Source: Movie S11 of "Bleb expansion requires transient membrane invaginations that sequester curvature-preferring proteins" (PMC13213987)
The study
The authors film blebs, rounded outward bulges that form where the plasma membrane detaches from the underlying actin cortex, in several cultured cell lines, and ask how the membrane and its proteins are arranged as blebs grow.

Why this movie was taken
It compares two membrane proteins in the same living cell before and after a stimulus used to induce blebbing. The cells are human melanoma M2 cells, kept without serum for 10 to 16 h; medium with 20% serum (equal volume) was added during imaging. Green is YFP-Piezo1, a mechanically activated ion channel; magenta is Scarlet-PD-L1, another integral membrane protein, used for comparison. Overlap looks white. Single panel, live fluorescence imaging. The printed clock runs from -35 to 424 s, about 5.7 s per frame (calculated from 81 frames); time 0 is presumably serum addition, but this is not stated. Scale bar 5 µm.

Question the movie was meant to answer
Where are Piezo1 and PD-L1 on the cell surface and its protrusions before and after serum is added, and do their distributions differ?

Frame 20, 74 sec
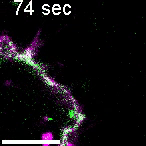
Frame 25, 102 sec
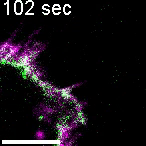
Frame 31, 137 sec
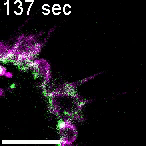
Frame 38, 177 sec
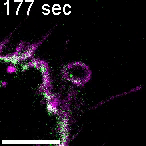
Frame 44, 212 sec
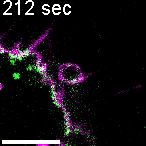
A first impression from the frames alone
Piezo1 moves from the base to the rim of a small dome that barely shrinks. Seen: at 131-137 s the dome's outline is PD-L1-rich while Piezo1 lies as a broken line and spots across its base. By about 148-177 s the base signal fades and Piezo1 appears along the rim, while the dome persists at similar size. Established: cortex commonly reassembles under bleb membrane before retraction. Inference: because the dome does not collapse first, membrane crowding is a weak explanation here, unlike in the giant bleb. It may be the cleanest view of Piezo1 entry, by diffusion from the neck or with returning cortex.

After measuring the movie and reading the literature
Piezo1 returns to a bleb as it retracts
In one small bleb the Piezo1 channel stays behind as a broken line at the base, that line fades, and about 20 seconds later Piezo1 builds up on part of the bleb's own membrane as it begins to pull back, much as the paper's other movies and discussion already show.

First, what could not be tested: there is no z-stack, actin or ezrin channel, or photobleaching here, so neither the cause of Piezo1's return nor its route can be settled.

In this melanoma cell a small bleb appears between 126 and 131 s. The PD-L1 outline jumps outward while Piezo1 stays behind as a broken line where the edge had been; the separation of the two signals rises from 0.17 to 0.43 µm. The first half of the observation is right.

The second half needs correcting. The base line fades to near nothing by about 154 s (86 to 9 grey levels), and base PD-L1 fades with it. The rim ratio of Piezo1 to PD-L1 stays at 0.20-0.36 until 166 s, then climbs to 0.52 at 177 s and 0.64 at 189 s. In between, local Piezo1 drops to well under half and later recovers, so a direct move is not shown. The gain is in the middle and upper rim; the lower sector shows none through 177 s. The bleb does shrink: its edge holds at 12.5-13.5 px to frame 36 and falls to 9-10 px by frames 39-40, as Piezo1 rises.

Crowding alone is a weak explanation: from 166 to 189 s rim Piezo1 rises fourfold and PD-L1 by about half. Focus or tilt is a real concern. A neighbour defocuses at frames 34-36, whole-frame Piezo1 dips by a quarter, and one of two reference areas changes in parallel with the rim; the other is steady to frame 40. The mid-rim patch does not suit a front from the upper neck, but the lower flank was already intermediate.

The general behaviour repeats. In Movie S10 four of four blebs are nearly free of Piezo1 at full size and gain it as they shrink. Base fall before rim gain is seen in one of those four, and rim gain without any shrinkage in none. The giant bleb of this movie is a poor fit: it loses about a quarter or more of its measured radius with no change in ratio and gains only late. So the count is five of six blebs. One pre-drug bleb in S12 looks similar by eye.

The source paper covers this. Fig. 4C shows Piezo1 on the rim of a shrinking bleb, and the Discussion says curvature-preferring proteins redistribute along the membrane as blebs retract and the cortex reassembles. Only the timing in one dome is left, and one noisy bleb cannot establish it.

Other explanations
1. Change of focal plane or tilt: about 25% as main cause, likely as a contributor. For: a neighbour defocuses at frames 34-36, whole-frame Piezo1 dips, the lower-right reference ratio moves with the rim, base PD-L1 is lost too, PD-L1 haze lies inside the dome at frames 30-31. Against: PD-L1 rim width 6.5-8.5 px in frames 32-43, steady upper-left reference to frame 40, repeat in S10.
2. Crowding as area shrinks: under 5% as sole cause here. From frame 36 to 40 rim Piezo1 rises 21 to 84, rim PD-L1 only 88 to 130. S10 has no PD-L1, so it cannot make this comparison; there, bleb C gains many-fold for a 21% loss of height, but pixels near zero are clipped.
3. Diffusion from the neck versus cortical capture: cannot tell. A mid-rim hotspot (about -35 degrees) appears at frames 37-38 while the stretch toward the upper-left neck stays low to about frame 41; but the lower flank was already intermediate (0.26 to 0.5), so entry from that side is possible (one noisy bleb).
4. Internalised base fragments plus separate delivery: about 10%. The paper says some SBIs fragment and internalise; not tested here. (Rivals 1 and 4 can coexist with the main reading.)

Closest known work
Nearest: PMC13213987 (opened; source): same sequence in Fig. 4C and S10 and stated in the Discussion. Left as new: only the timing of base loss against rim gain in one dome.
PMC9719557 (opened, bleb passages): curvature sorts Piezo1, including tethers pulled from blebs; no bleb-retraction time course in the passages read.
PMC4632591 (opened, passages): a cortex reforms under the bleb membrane and retracts it; no Piezo1.
PMC12699424 (opened; preprint abstract): Dictyostelium, new cortex forms while the old one is degraded; no Piezo1.
PMC9016622 (opened, passages): Piezo1 activation reduces blebbing; no base-to-rim movement in the passages read.
PMC7817837 (not opened; abstract): cortex reassembly in retracting blebs.

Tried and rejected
The larger cavity to the lower right was first taken as the dome; it has Piezo1 on its wall from frames 25-26 and then defocuses, so it does not fit. Crowding as sole cause: PD-L1 rose far less. Conserved base-to-rim transfer: the local Piezo1 total dips. Entry without shrinkage: 0 of 5 blebs tested (this dome, 4 in S10), though bleb B in S10 has a small gain (2.2 to 7.9) at a 6% loss of height. Giant bleb as a repeat: weak and late, ratio then falling to 0.15-0.20 in frames 70-73 where the geometry fails. Channel registration was requested in a check but its output was cut off, so small constant offsets between channels are unchecked. The first script failed for a missing module.

